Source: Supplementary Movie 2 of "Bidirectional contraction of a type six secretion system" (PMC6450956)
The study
The authors use live fluorescence imaging and electron cryotomography to examine the type six secretion system T6SS-1 of enteroaggregative Escherichia coli (EAEC), a phage tail-like apparatus with a contractile sheath around an inner tube.

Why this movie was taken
It shows selected examples of sheath behaviour in EAEC 17-2 cells whose sheath protein TssB1 is tagged with sfGFP at its chromosomal locus. Cells were grown at 37 °C in minimal medium and imaged live on an agar pad by spinning disk confocal microscopy, 1 frame every 3 s. The single grey-scale channel is TssB1-sfGFP: brighter means more labelled sheath protein; faint diffuse signal is cytoplasmic sfGFP. Example clips appear to follow one another, each with the authors' category label at top ("canonical" and "split" are seen), a clock (apparently min:s, probably restarting per clip) and a blue arrowhead, presumably marking the structure of interest. Some crops are rotated. Scale bar 2 µm.

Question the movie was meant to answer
How do individual labelled sheath structures change in length, position and brightness over time, and does this differ between examples?

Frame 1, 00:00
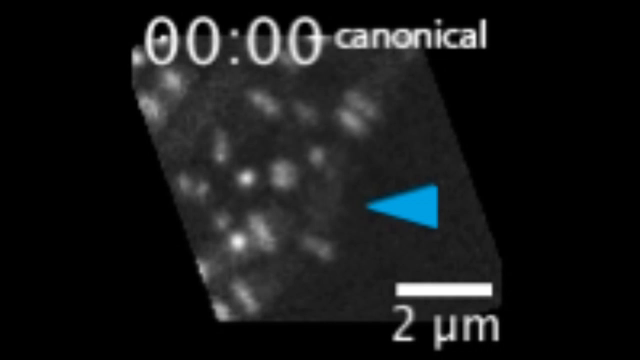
The T6SS-1 of EAEC is a contractile injection machine. In earlier work, a membrane complex (TssJLM) anchors a baseplate in the envelope, and an Hcp tube tipped by a VgrG spike grows inward from it, wrapped by a TssB1/TssC1 sheath that lengthens from its far end under TssA. Contraction to roughly half length, far faster than the 3 s frame interval, drives tube and spike out of the cell, and the ClpV ATPase then dismantles the contracted sheath so its subunits can be reused. TssB1-sfGFP reports the sheath alone, so the movie can test whether each sheath follows that cycle or departs from it.

The population is already active. Many cells hold sheaths, some as rods about 0.6–0.8 µm long, short enough to be spanning a cell's width, others as compact bright spots. A spot could be a contracted sheath, a young one, or a rod seen end-on; one frame cannot separate these. The cell beside the arrowhead shows only faint diffuse signal there, presumably unassembled TssB1 in the cytoplasm, with no distinct sheath at the marked site. The "canonical" example therefore probably starts before assembly, with a subunit pool available.

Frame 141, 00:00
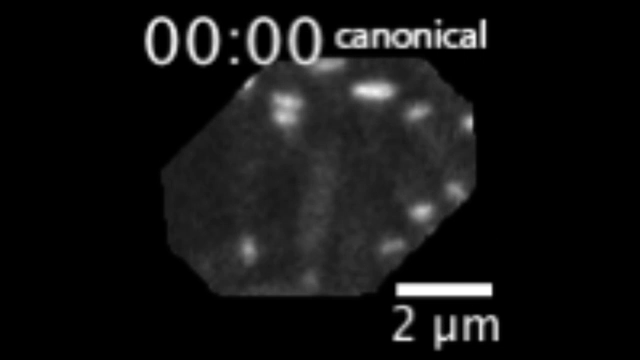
The marked sheath completes a full firing cycle in under six minutes, supporting the earlier guess that the clip began before assembly. By 01:12 a short sheath has formed at one side of the cell. It grows toward the opposite side, spans the width at about 0.8 µm by 02:24, and keeps that length at 03:27, so growth probably stops at the far envelope and the loaded machine waits.

By 04:39 the sheath is shorter and brighter, with its far end drawn back toward the side where growth began. This fits contraction onto an anchored baseplate: the same TssB1 packed into less length. By 05:51 it is gone and only diffuse TssB1 remains, consistent with ClpV disassembly and recycling. Several neighbouring rods stay extended for minutes, so a complete sheath need not fire promptly.

A second canonical example now starts in another cell, whose cytoplasm holds diffuse TssB1 but no distinct sheath along its middle.

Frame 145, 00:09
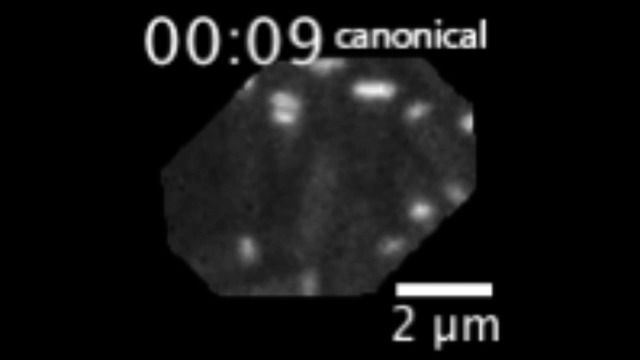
The second canonical cell has not visibly begun to build a sheath. Nine seconds on, its TssB1 is still diffuse along the cell body, with no focus at the envelope that could mark a new baseplate starting polymerisation. This is unsurprising, since the first example needed more than a minute to show a clear short sheath. If a membrane complex or baseplate is already forming here, it would be invisible, because only the sheath protein is labelled.

The neighbouring sheaths hold their length and place: the brightest rod remains about 0.9 µm long, and the closely paired sheaths stay side by side. None shows the abrupt shortening expected of firing, so these structures persist over this short interval whether they are extended or already contracted. A spot at the crop's edge, near the end of the diffuse cell, looks slightly longer and brighter, but it is cut off, so drift or focus could explain it as well as growth.

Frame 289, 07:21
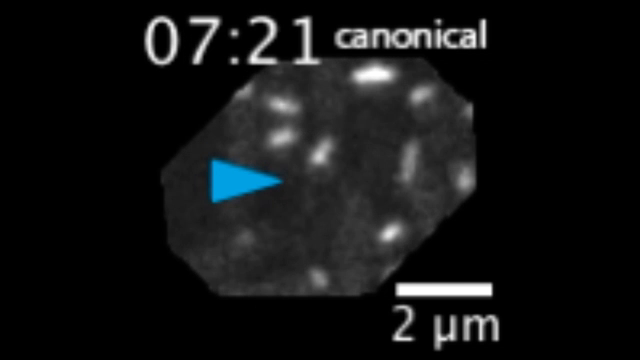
The second canonical cell also builds, holds and fires a sheath, and its polarity can be read. TssB1 at the marked site is diffuse until 01:21; a focus appears on the arrowhead side at 01:30 and lengthens away from it, spanning 0.7–0.8 µm by 02:15. The rod keeps that length until 06:00. By 06:09 it is shorter and brighter, with the end that grew drawn back toward the start, as expected for contraction onto an anchored baseplate. By 06:18 it has swung to lie along the cell, so the contracted sheath has probably come off its anchor. It then looks like part of a longer structure whose near end fades, and by 07:03 only a tilted sheath further along remains. Probably a new sheath formed beside the old one as ClpV dismantled it, though the fired sheath alone, moved and partly disassembled, is possible.

A neighbour shows recycling more clearly: its compact spot fades by 01:21, diffuse TssB1 becomes more visible by 02:33, and a rod of about 1 µm, running roughly along the cell, is present by 04:57. The brightest rod persists throughout without contracting, so dwell time varies widely.

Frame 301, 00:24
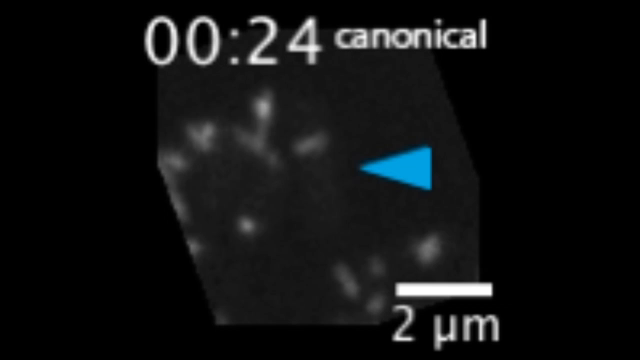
Sheaths that are no longer held at both ends move freely at the close of the second example. One of the closely paired sheaths, compact and bright, swings from lying across its neighbour's side to nearly perpendicular within 9 s, as a contracted sheath released from its anchor might. The tilted sheath looks slightly longer and more even by 07:30. That weakens the idea that it is the fired sheath, which should not re-extend, and favours new assembly, although tilting into the focal plane would look similar.

The movie then moves to a third canonical example in different cells. The marked site has no distinct sheath at 00:24, only faint diffuse TssB1, so this clip also seems to start before assembly. Nearby, a bent structure about 0.9 µm long straightens by 00:15, then loses its short arm, leaving a rod of 0.7–0.8 µm. It does not brighten, which argues against contraction; partial ClpV disassembly, or one of two overlapping pieces moving out of focus, fits better. The other sheaths largely hold steady.

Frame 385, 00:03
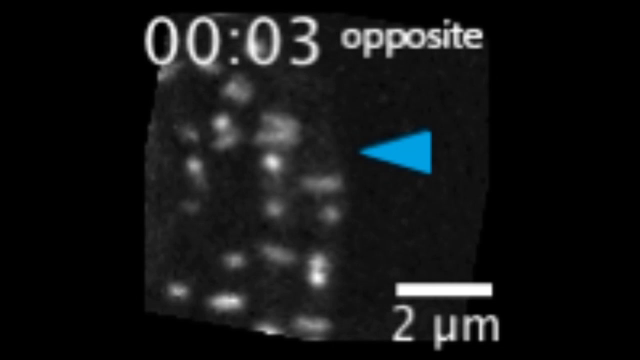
The third canonical sheath grows and contracts with the same polarity as the first, then comes loose. A TssB1 focus appears at 00:42 on the side away from the arrowhead, beside an existing rod in probably the same cell. Its end nearer the arrowhead advances, quickly at first and then more slowly, until the sheath is about 0.7–0.8 µm long by about 02:00. That length holds until 03:33; by 03:42 the sheath is about 0.5 µm and brighter, with the end that grew drawn back. This fits firing through a baseplate anchored where assembly began. By 04:00 the contracted sheath has swung round to touch the adjacent rod, so it is probably no longer held, and by 04:27 little of it remains beyond that rod, consistent with ClpV disassembly, although the two overlap. The adjacent rod stays extended throughout, so each machine probably fires on a local trigger rather than a cell-wide signal.

A new category, "opposite", now begins in cells crowded with sheaths. The marked site holds only diffuse TssB1, so assembly has probably not started. The label may mean contraction toward the end opposite the start of growth, which would challenge the idea that the baseplate anchor always holds.

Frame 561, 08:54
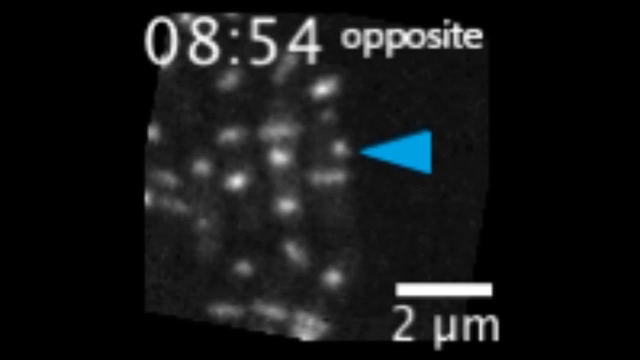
The marked sheath contracts toward the side opposite the one where it began, as the label suggested. At 01:33 a faint TssB1 focus sits at the cell side away from the arrowhead. It lengthens toward the arrowhead into a rod of about 0.7 µm by 02:36 and stays extended until 08:09. By 08:18 it is shorter and about 1.5 times brighter, with its arrowhead-side end in place and its starting end drawn in. By 08:54 only a compact spot remains by the arrowhead-side envelope, while the adjacent rod still spans the cell, so cell drift cannot explain the shift. Because the displacement is already there within 9 s of firing, a normal shot followed by slow drift is unlikely. Probably the baseplate end gave way while the far end stayed clamped; in earlier work on E. coli, TagA sits at that end and is needed for contraction toward it (PMC6745524). Whether such a shot pushes out the tube is not shown here.

The same cell also suggests recycling: bright paired spots largely disappear by 01:33, and diffuse TssB1 becomes more visible there as new rods assemble by 03:03. The rod on the marked sheath's other side shortens abruptly between 07:06 and 07:15, dims and has almost vanished by 07:51, consistent with loss of hold and disassembly.

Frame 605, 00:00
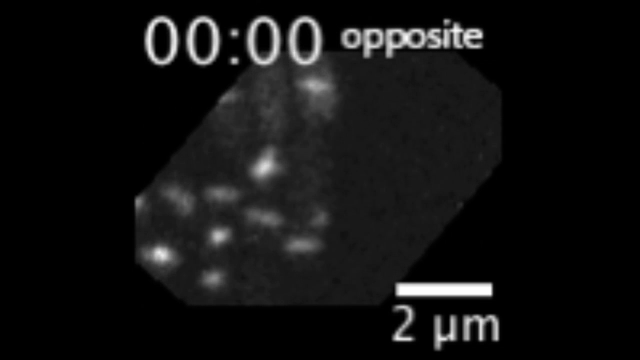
The oppositely contracted sheath is cleared, and a new one probably starts near its place. The compact spot dims at the arrowhead-side envelope and cannot be told from the cytoplasm by 09:12, about 54 s after it contracted, consistent with ClpV disassembly. A separate focus then appears about 0.3 µm further into the cell at 09:21, brightens to 09:48 and reaches only about 0.4 µm, a length it keeps through 10:51. Because it brightens from almost nothing, new assembly fits better than drift of the old sheath, although a fragment moving back into focus is possible. Elsewhere, a bright spot fades within about 45 s, a similar clearance time.

The shortened neighbour had disappeared by about 08:00. A faint focus near its site at 08:54 lengthens into a tilted rod by 09:39, so this too is probably a new sheath, possibly using recycled TssB1.

A second "opposite" example then opens. The outermost cell holds diffuse TssB1, one rod of about 0.8 µm with a faint focus beside it, and a sheath further along. No site is marked yet, and the stretch between them has no distinct sheath.

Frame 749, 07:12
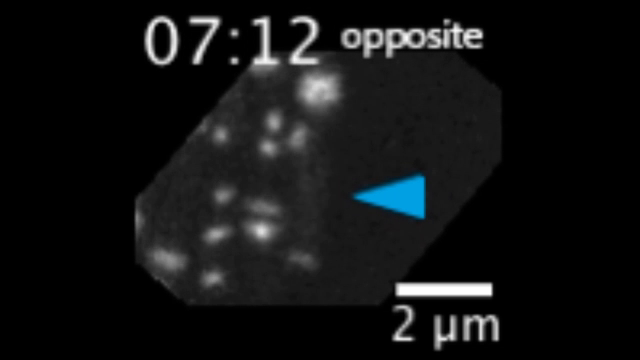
The marked sheath reverses polarity, and both its growth and its collapse are visible. A TssB1 focus appears at the cell side away from the arrowhead at 00:27 and lengthens toward it into a rod of 0.7–0.8 µm by about 01:03, which holds for about four and a half minutes. Between 05:33 and 05:42 the rod shortens and brightens: the end it grew toward stays put and the starting end draws in. Only a spot is left at the arrowhead side by 06:09 and nothing by 06:36, while diffuse TssB1 becomes more visible there, consistent with ClpV recycling. Probably the baseplate end gave way and the distal hold did not.

A second rod, assembled in probably the same cell by 02:24, stays extended for more than a minute after the marked one fires, then shortens and brightens between 06:45 and 06:54. It first draws in toward the arrowhead side, but by 07:12 it is tilted and displaced across the cell, as a contracted sheath released from its last anchor might be. In the neighbouring cell, a rod built beside an existing one between 02:24 and 03:36 contracts by 06:00 while its partner stays extended. Both cases support local triggering.

Further along, TssB1 gathers into a broad, bright, mottled mass, perhaps several packed sheaths or an aggregate.

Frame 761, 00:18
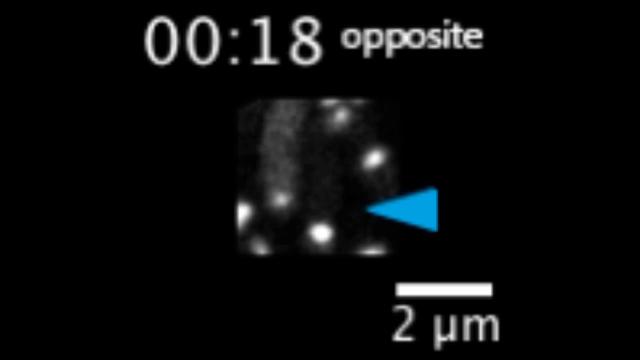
The end of the second "opposite" example shows ClpV-like clearance under way: in 9 s the tilted sheath displaced within the outermost cell becomes dimmer and more compact, and a spot in a neighbouring cell fades too, though focus drift could contribute.

The third "opposite" example opens with TssB1 distributed very unevenly between cells. One cell has abundant diffuse TssB1 along its visible length and no sheath at 00:00. Its neighbours show bright sheaths against a dim cytoplasm, as expected if assembly depletes the soluble pool. By 00:09 a focus appears near the visible end of the diffuse cell, and it is more distinct by 00:18. This is probably a new sheath beginning to polymerise, although a structure moving into focus is possible.

Nearby, a short piece and a tilted rod come together by 00:09 and look like one spot by 00:18, suggesting mobile, perhaps detached sheaths. A bright elongated sheath becomes round, through contraction or tilting end-on. The marked site still has no distinct sheath.

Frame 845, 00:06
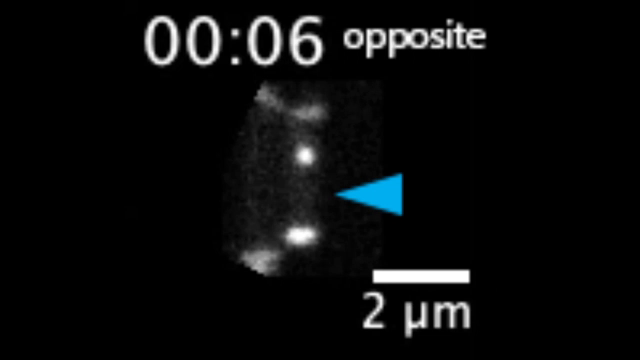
The third "opposite" example gives another clear polarity reversal. By 01:03 a faint TssB1 focus sits at the cell side away from the arrowhead; by 01:48 it has lengthened toward the arrowhead into a rod of about 0.7 µm, still extended at 02:51. By 03:00 it has contracted to a bright, compact spot at the arrowhead-side end, its starting end drawn in. The spot is dimming by 03:54 and gone by 04:03, about a minute after firing, consistent with ClpV clearance. The neighbouring cell's sheath stays put, so drift cannot explain the shift. Again, the baseplate end probably let go while the distal end held.

The round sheath beside it stays bright until about 01:39, when this rod is already almost full length, and is gone by about 02:15. That favours contraction and disassembly over end-on tilting, but its subunits came too late to build the marked rod. The TssB1-rich cell builds two sheaths by 01:03 while its diffuse signal falls by about 40%, supporting pool depletion.

A fourth "opposite" example now opens, with only diffuse TssB1 at the marked site, between two bright sheaths.

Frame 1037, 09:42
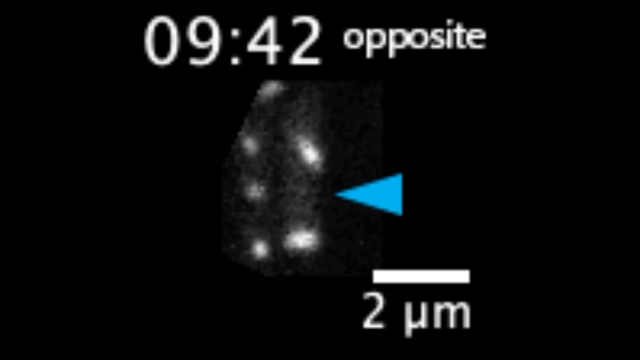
The marked sheath in the fourth "opposite" example assembles, waits and collapses onto the end it grew toward. A TssB1 focus appears at the cell side away from the arrowhead at 02:12 and lengthens toward it into a rod of about 0.8 µm by 02:57, still extended at 06:15. By 06:24 a brighter, shorter sheath sits at the arrowhead-side end, and by 06:42 it lies beside a second, smaller piece, so the sheath may also have broken. The pieces are not held: one slides along the cell, touches the flanking sheath at about 07:30 and can no longer be told from it by 08:12. It may have been disassembled or have stayed against that sheath, which remains brighter than before.

Recycling probably links neighbouring machines. The flanking sheath on that side disappears by 01:45 as diffuse TssB1 rises, and a new focus near its site at 03:24 elongates across the cell by 04:54. On the other side, the compact spot is gone by 00:42; after a gap of about 45 s a new focus grows into a wide rod by 03:24, so this is new assembly, not re-extension. That sheath becomes short and bright at about 09:06 and is narrower and tilted by 09:42, suggesting contraction and then release.

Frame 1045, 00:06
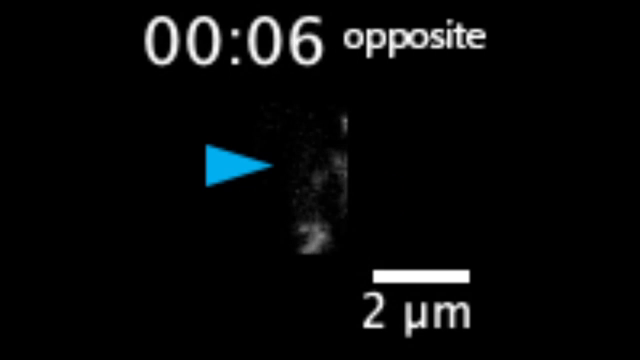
The tilted sheath in the fourth "opposite" cell is probably contracted and now being taken apart. In 9 s, by 09:51, it becomes shorter and somewhat dimmer. Fresh contraction alone should concentrate TssB1 and brighten it, so ClpV removing subunits fits better, although tilting out of focus would look similar. A compact spot in the neighbouring cell fades over the same seconds, which fits clearance too. The rod spanning the marked cell keeps its length and brightness, so it remains extended while its neighbour is lost, and the marked site stays empty.

A fifth "opposite" example then opens in a different cell. No distinct sheath spans the marked site at 00:06. The cell shows only weak signal there, with a faint patch deeper in, away from the arrowhead, and a brighter, irregular TssB1 structure further along. The patch could be a young sheath or a remnant, but it is too weak to call. The clip is just appearing after a blank frame, so its dimness does not show that the cell holds little TssB1.

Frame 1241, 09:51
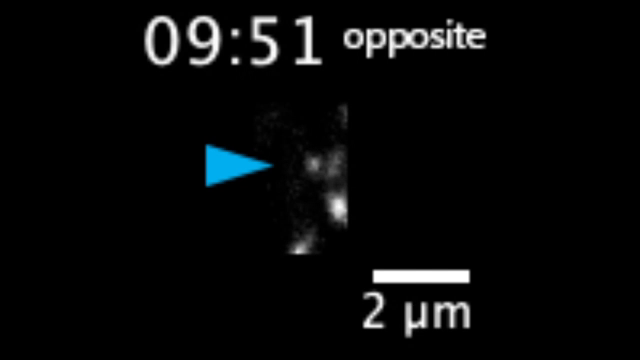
The marked sheath assembles quickly, waits extended for about eight minutes, then contracts away from the side where it began. A TssB1 focus appears on the arrowhead side at 00:42 and lengthens away from it into a rod of about 0.65 µm by 01:09, so the faint patch seen on the far side at 00:06 was not this sheath. The rod still spans the cell at 09:15. By 09:24 it is shorter and about 1.5 times brighter: the starting end has drawn in while the far end holds. It then tilts, and by 09:51 is a compact spot on the far side. The polarity is therefore reversed, although this arrowhead lies on the starting side.

A second sheath appears beside the rod as a spot at about 03:15 and widens to about 0.6 µm by 05:03. From 05:12 to 05:30 two spots lie in its place, so this unmarked sheath probably split; both are gone by 06:06, consistent with ClpV disassembly. The marked sheath stays extended throughout, again favouring local triggering. Further along, a sheath shrinks away by 06:42 and a bright tilted one appears by 08:12, possibly built from recycled subunits, though the crop cuts it off.

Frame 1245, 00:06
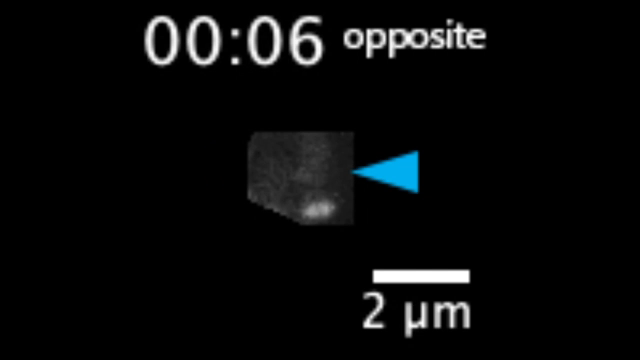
A sixth "opposite" example opens in a different cell, where the marked machine is at most at the very start of sheath assembly. No rod spans the cell beside the arrowhead. TssB1 there is mostly diffuse along the cell body, so a soluble subunit pool is available. A faint patch, barely above that pool, sits at the cell side away from the arrowhead, level with the marked site. It could be a young sheath on its baseplate, a remnant of an earlier one, or noise. If it is a young sheath, growth should extend toward the arrowhead, and a reversed contraction should end on that side.

Just along what is probably the same cell, a brighter structure about 0.7 µm long already crosses the width. Its slightly two-lobed look could mean two sheaths close together or one uneven rod.

The fifth example ended with its contracted spot still present, so its clearance was not seen.

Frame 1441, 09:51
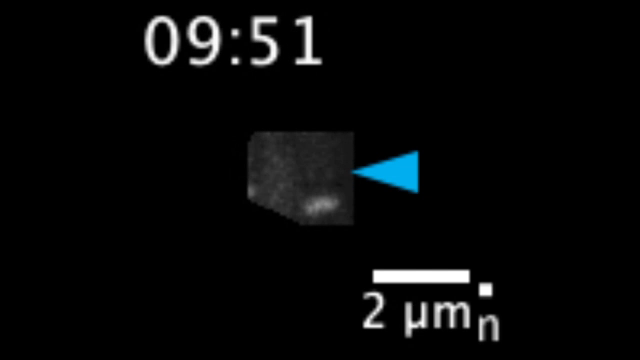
The marked sheath contracts toward the end it grew toward, but probably leaves a small piece behind. A TssB1 focus appears at the cell side away from the arrowhead at 00:33, near the earlier faint patch, and lengthens toward the arrowhead to about 0.8 µm by 01:09. The rod holds for about six minutes. Between 07:18 and 07:27 a bright, compact spot forms at the arrowhead-side end, while a small dim spot stays near the starting end until 07:36. This suggests that the sheath broke close to its baseplate, leaving a stub there, rather than letting go cleanly. The bright spot is gone by 08:12, consistent with ClpV disassembly.

The neighbouring cell's sheath lies almost end to end with it but is not synchronous: it appears at 01:18, about 45 s later, and contracts by 06:42, about 45 s earlier. A shot across the contact provoking the other machine would therefore need a long delay, so coincidence is as likely. Diffuse TssB1 becomes more visible in that neighbour by 08:12, consistent with recycling.

The other sheath in the marked cell persists throughout. A second structure lies against it from 03:24 to 05:30 and is lost after a brief bright, compact stage at about 05:39, without setting off the marked sheath, so triggering was probably local.

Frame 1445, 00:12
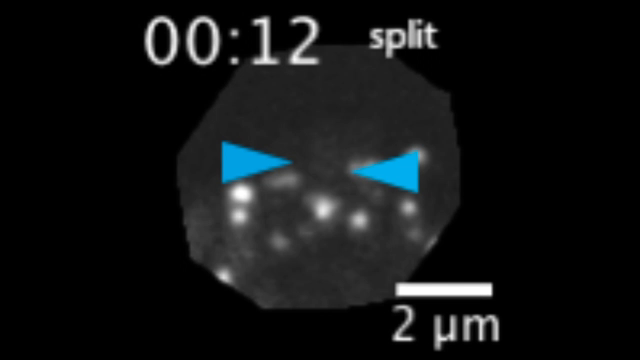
A new category, "split", opens in a different group of cells, and the first marked sheath has probably not assembled yet. Beside the first arrowhead there is only weak TssB1 signal. The second arrowhead, facing it about 1.2 µm away, lies over brighter signal that shows on either side of it, so it probably marks a separate sheath that is already there and partly hidden. The label suggests that a sheath may break and contract toward both sides, leaving two spots. That would be expected if the baseplate and the distal anchor both hold while the sheath between them fails, whereas in the "opposite" examples the baseplate end probably lets go. This is a guess from the label.

The surrounding cells are rich in compact, bright TssB1 spots, including a close pair, alongside a dimmer rod of about 0.7 µm. Many of these spots may be contracted sheaths, but young or end-on ones would look the same, and a close pair alone does not show a split.

The sixth "opposite" example ended with its marked site still empty and its companion sheath still in place.

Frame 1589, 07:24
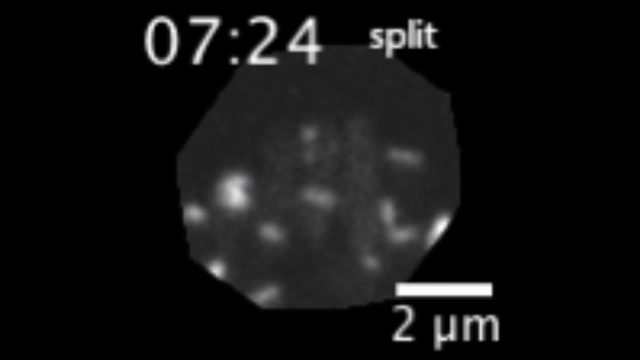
Two marked sheaths break in two and contract toward both sides, as guessed from the label. Under the second arrowhead lay a complete sheath of about 0.7 µm, visible by 00:39; by 00:57, within 9 s, two spots replace it, and both are gone by 01:33 as diffuse TssB1 rises there. Beside the first arrowhead a focus appears on that side at 00:30 and lengthens away from it into a rod of about 0.65 µm by 01:15, which holds until 05:54. By 06:03 two compact spots sit at its former ends, about 0.5 µm apart, with a gap between them. Probably the baseplate and the distal clamp both held while the sheath failed between them, so each part shortened onto its own anchor. The spots fade by 06:39–06:48, consistent with ClpV disassembly. A third spot further along the cell was already faintly present at 05:45, before the break, so it is not a fragment. It brightens as the fragments fade and is dimming again by 07:24.

A bright cluster in the adjacent cell becomes round and bright at 05:36, is mostly lost by 06:12 and is followed by stronger diffuse signal, again suggesting recycling.

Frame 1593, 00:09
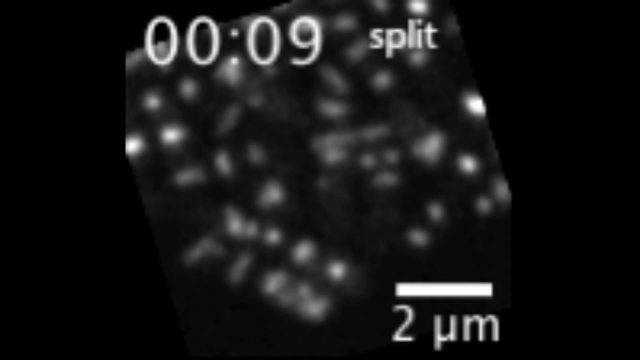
The new "split" example catches a sheath breaking apart within 9 s, quickly enough to be the contraction itself. At 00:00 a TssB1 rod of about 0.7 µm lies between two neighbouring rods. By 00:09 two compact spots sit near its former ends, about 0.5 µm apart on the same axis, with a dim gap between them. The adjacent rods stay in place, so drift cannot explain this. Probably both ends held while the sheath ruptured between them and each part contracted toward its own anchor, as in the previous clip. No arrowhead is shown yet, so it is not clear that this is the sheath the authors chose.

Both fragments remain, so disassembly has not finished. These crowded cells show little diffuse TssB1, consistent with most being assembled. Elsewhere, an elongated sheath becomes rounder and dimmer, suggesting ClpV disassembly or tilting, and one rod gains a short arm, perhaps a second sheath moving into view.

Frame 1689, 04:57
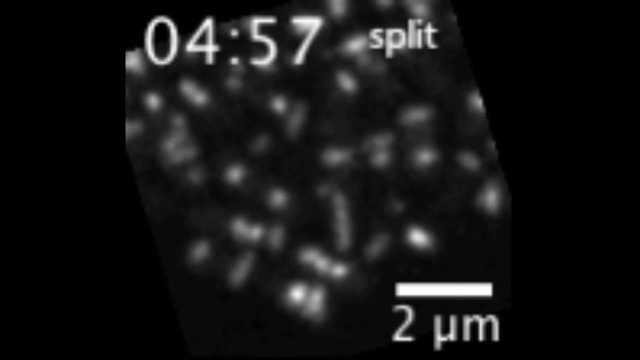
The marked "split" sheath grows slowly, ruptures almost as soon as it is complete and is cleared, all within about three minutes. A TssB1 focus appears on the arrowhead side at 00:54 and lengthens away from it, reaching only about 0.5 µm by 01:39 and 0.7–0.8 µm by 02:42. By 02:51 two spots lie near its former ends, about 0.5 µm apart, so here there is no long extended hold. Both drift slightly and the far one is brighter for longer, perhaps because the break left more sheath on the distal clamp than on the baseplate. By 03:45 only weak signal remains, consistent with ClpV disassembly within about a minute.

Splitting is not confined to this sheath. The pieces of the earlier rupture, in a neighbouring cell, are gone by 01:39, and another short rod that assembles there by 02:42 becomes two spots by 03:00 while rods nearby stay whole.

Further along probably the marked cell, a short sheath built by 03:18 is compact by 04:03. A rod then lengthens along the cell axis to about 1.2 µm by 04:57. It is probably newly assembled, partly from recycled TssB1, and longer because no side envelope stopped its growth.

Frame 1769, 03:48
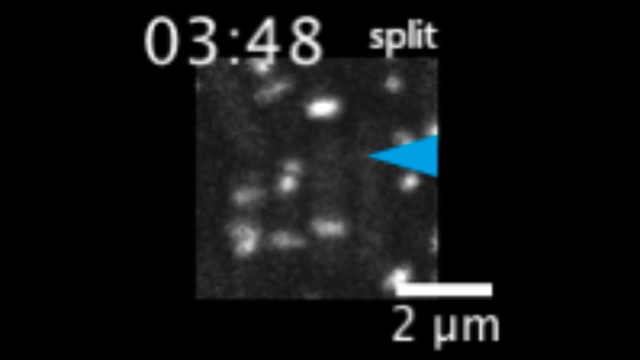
The third marked "split" sheath also breaks, and its fragments then move apart. The site is empty at 00:30; a TssB1 focus appears on the side away from the arrowhead by 00:39 and lengthens toward it into a rod of about 0.65 µm by 01:15, still extended at 01:51. By 02:00 two spots sit near its former ends, about 0.5 µm apart on the same axis, so both ends were probably held when the sheath ruptured between them. The fragments then shift in opposite directions along the cell and are about 0.9 µm apart by 02:27, farther than the rod was long. The contracted pieces have therefore probably slipped from their anchors after the break. Both are gone by about 03:00, consistent with ClpV clearance.

A rod further along probably the same cell, assembled by 01:15 as two bright structures nearby disappeared, persists throughout, so recycling may have supplied it and the break was local. The sheath on the other side brightens by 01:51 with little shortening, suggesting a second sheath alongside more than full contraction.

